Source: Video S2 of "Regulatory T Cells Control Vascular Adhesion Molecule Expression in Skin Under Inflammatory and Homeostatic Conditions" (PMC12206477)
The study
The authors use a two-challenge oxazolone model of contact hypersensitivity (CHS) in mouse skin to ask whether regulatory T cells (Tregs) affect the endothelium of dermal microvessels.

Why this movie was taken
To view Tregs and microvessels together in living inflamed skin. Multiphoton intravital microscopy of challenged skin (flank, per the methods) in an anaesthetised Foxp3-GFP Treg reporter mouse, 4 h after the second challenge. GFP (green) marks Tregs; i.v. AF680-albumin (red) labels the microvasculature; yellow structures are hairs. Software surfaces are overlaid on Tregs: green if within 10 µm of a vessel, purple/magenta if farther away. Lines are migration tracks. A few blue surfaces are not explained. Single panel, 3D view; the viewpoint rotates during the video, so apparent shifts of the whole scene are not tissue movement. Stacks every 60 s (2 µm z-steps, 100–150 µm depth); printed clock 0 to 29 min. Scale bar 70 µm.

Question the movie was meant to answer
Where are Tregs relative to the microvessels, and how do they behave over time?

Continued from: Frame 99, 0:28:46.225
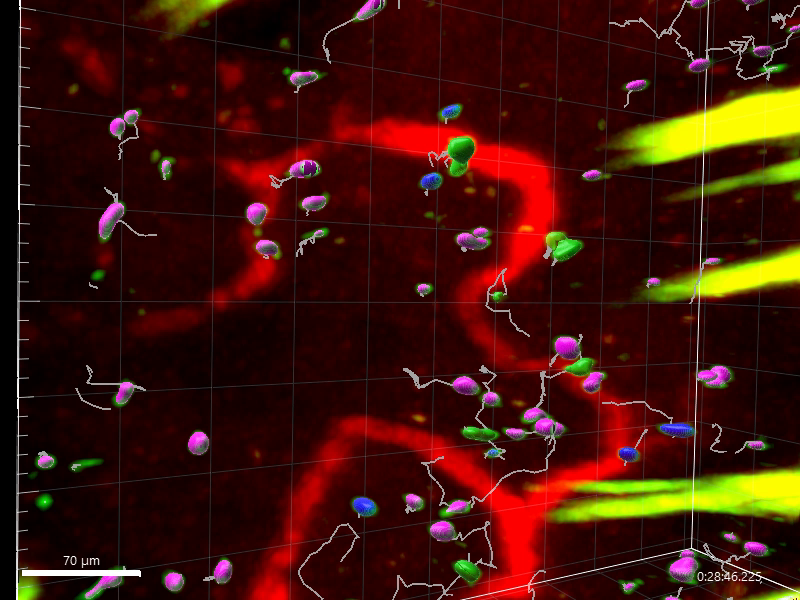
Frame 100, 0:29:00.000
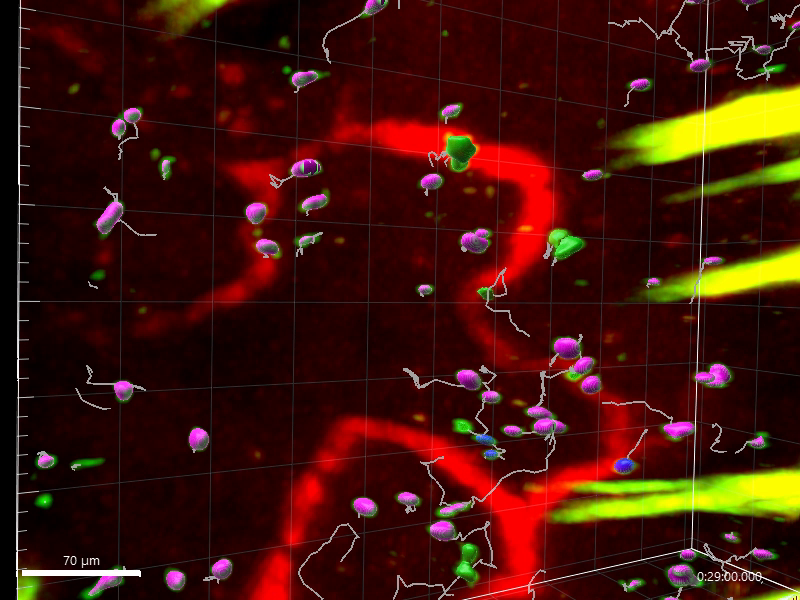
The final stack shows Tregs still stepping, touching and parting, while the anchored cells keep their places beside the vessel. Just above the lower vessel, the merged perivascular surface resolves into two bodies, one perivascular and one blue. This corrects my reading of lasting apposition: two Tregs that touched briefly and then parted fits better.

The small Treg on the inner bend shifts about 8 µm onto the winding vessel in this view, continuing its approach, and the blue-marked Treg farther down moves about 7 µm along the wall. The far-left Treg rounds up after its crawling step, probably pausing.

Both long-lived perivascular sites remain occupied, the cells still changing outline. Four other Tregs lose blue together with little movement, so that class is a poor readout of migration. Albumin becomes patchier in the lower vessel's left limb, but one stack cannot separate altered flow from a depth shift. The albumin signal between the vessels ends several-fold higher than at time zero, consistent with continuing leak into inflamed skin, though the changed viewpoint prevents an exact comparison.

Overall, a few Tregs stay at the vessel throughout while others visit and patrol; any effect on endothelium remains untested here.

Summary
In challenged skin, Foxp3-GFP Tregs divide between long stays beside microvessels and stop-and-go patrol of the dermal interstitium. At time zero most were classed as farther than 10 µm from a vessel, with only three small perivascular groups. Two of these sites stayed occupied for all 29 minutes while the cells changed shape, consistent with adhesion or local retention; the lower one is probably a touching pair.

Other Tregs visited. Between about 2 and 11 min, cells reached, crossed or left the vessels in this view. From about 11 to 19 min, one Treg followed the lower vessel's left limb at roughly 3–7 µm/min, then veered off it; another crept up the winding vessel during the first 18 min. Interstitial Tregs rounded, elongated and crawled in steps, probably through actin-driven protrusion and myosin contraction. Some gathered near the winding vessel around 20–21 min and began separating by 27–28 min.

Known Treg cytokines, contact and IL-2 competition could restrain inflammation at either site, but no signalling is shown. Albumin signal outside the vessels rose steadily, about doubling in the first 16 min before the viewpoint turned. This fits slow leak, although depth or detector drift is not excluded and nothing links it to Tregs.

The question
The movie answers partly. Most Tregs are interstitial and a minority perivascular, as the first and last frames show. Behaviour is mixed: two perivascular sites are occupied in every stack, while other cells crawl toward, along or away from vessels. The wall-following Treg is on the left limb at 18:36 and clear of it by about 20–21 min; the loosening group appears at 27:51 and 29:00.

Exact proportions and dwell times are insecure. Proximity classes sometimes changed with little movement, touching cells merged or split, blue is unexplained, and the projected view hides depth. Contact, and whether the cell overlying the upper vessel is inside or outside it, are unresolved. One field without a comparison cannot show that CHS causes this pattern.

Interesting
1. The long-lived perivascular Tregs remodel without leaving, suggesting a retention niche, perhaps pericytes, macrophages or integrin ligands. Persistence is well supported; the cause is a guess. At 24 h in this type of skin response, blocking αv integrin slows dermal Tregs (PMC8143438), so integrins may serve crawling as much as anchoring. Labelling the wall and perivascular cells, then blocking integrins or chemokine receptors, would test whether they detach.

2. One Treg follows the left limb for several minutes before peeling away, and another creeps up the winding vessel, backtracks and finally moves onto it. Perivascular matrix could guide them. I am moderately sure of the projected paths, less of true wall contact, and not of guidance. Comparing 3D tracks with vessel direction, collagen second-harmonic signal and randomised tracks would test it.

3. Tregs form a temporary group near the winding vessel, gathering around 20–21 min and loosening by 27–28 min. They may share an antigen-presenting cell or chemokine source; in related work, dermal Tregs formed dynamic clusters near hair follicles from 24 h after challenge (PMC8143438). Confidence is low, because depth and chance crowding could mimic contact. Imaging CD11c-reporter cells with faster stacks, and testing clustering against random positions, would separate these possibilities.

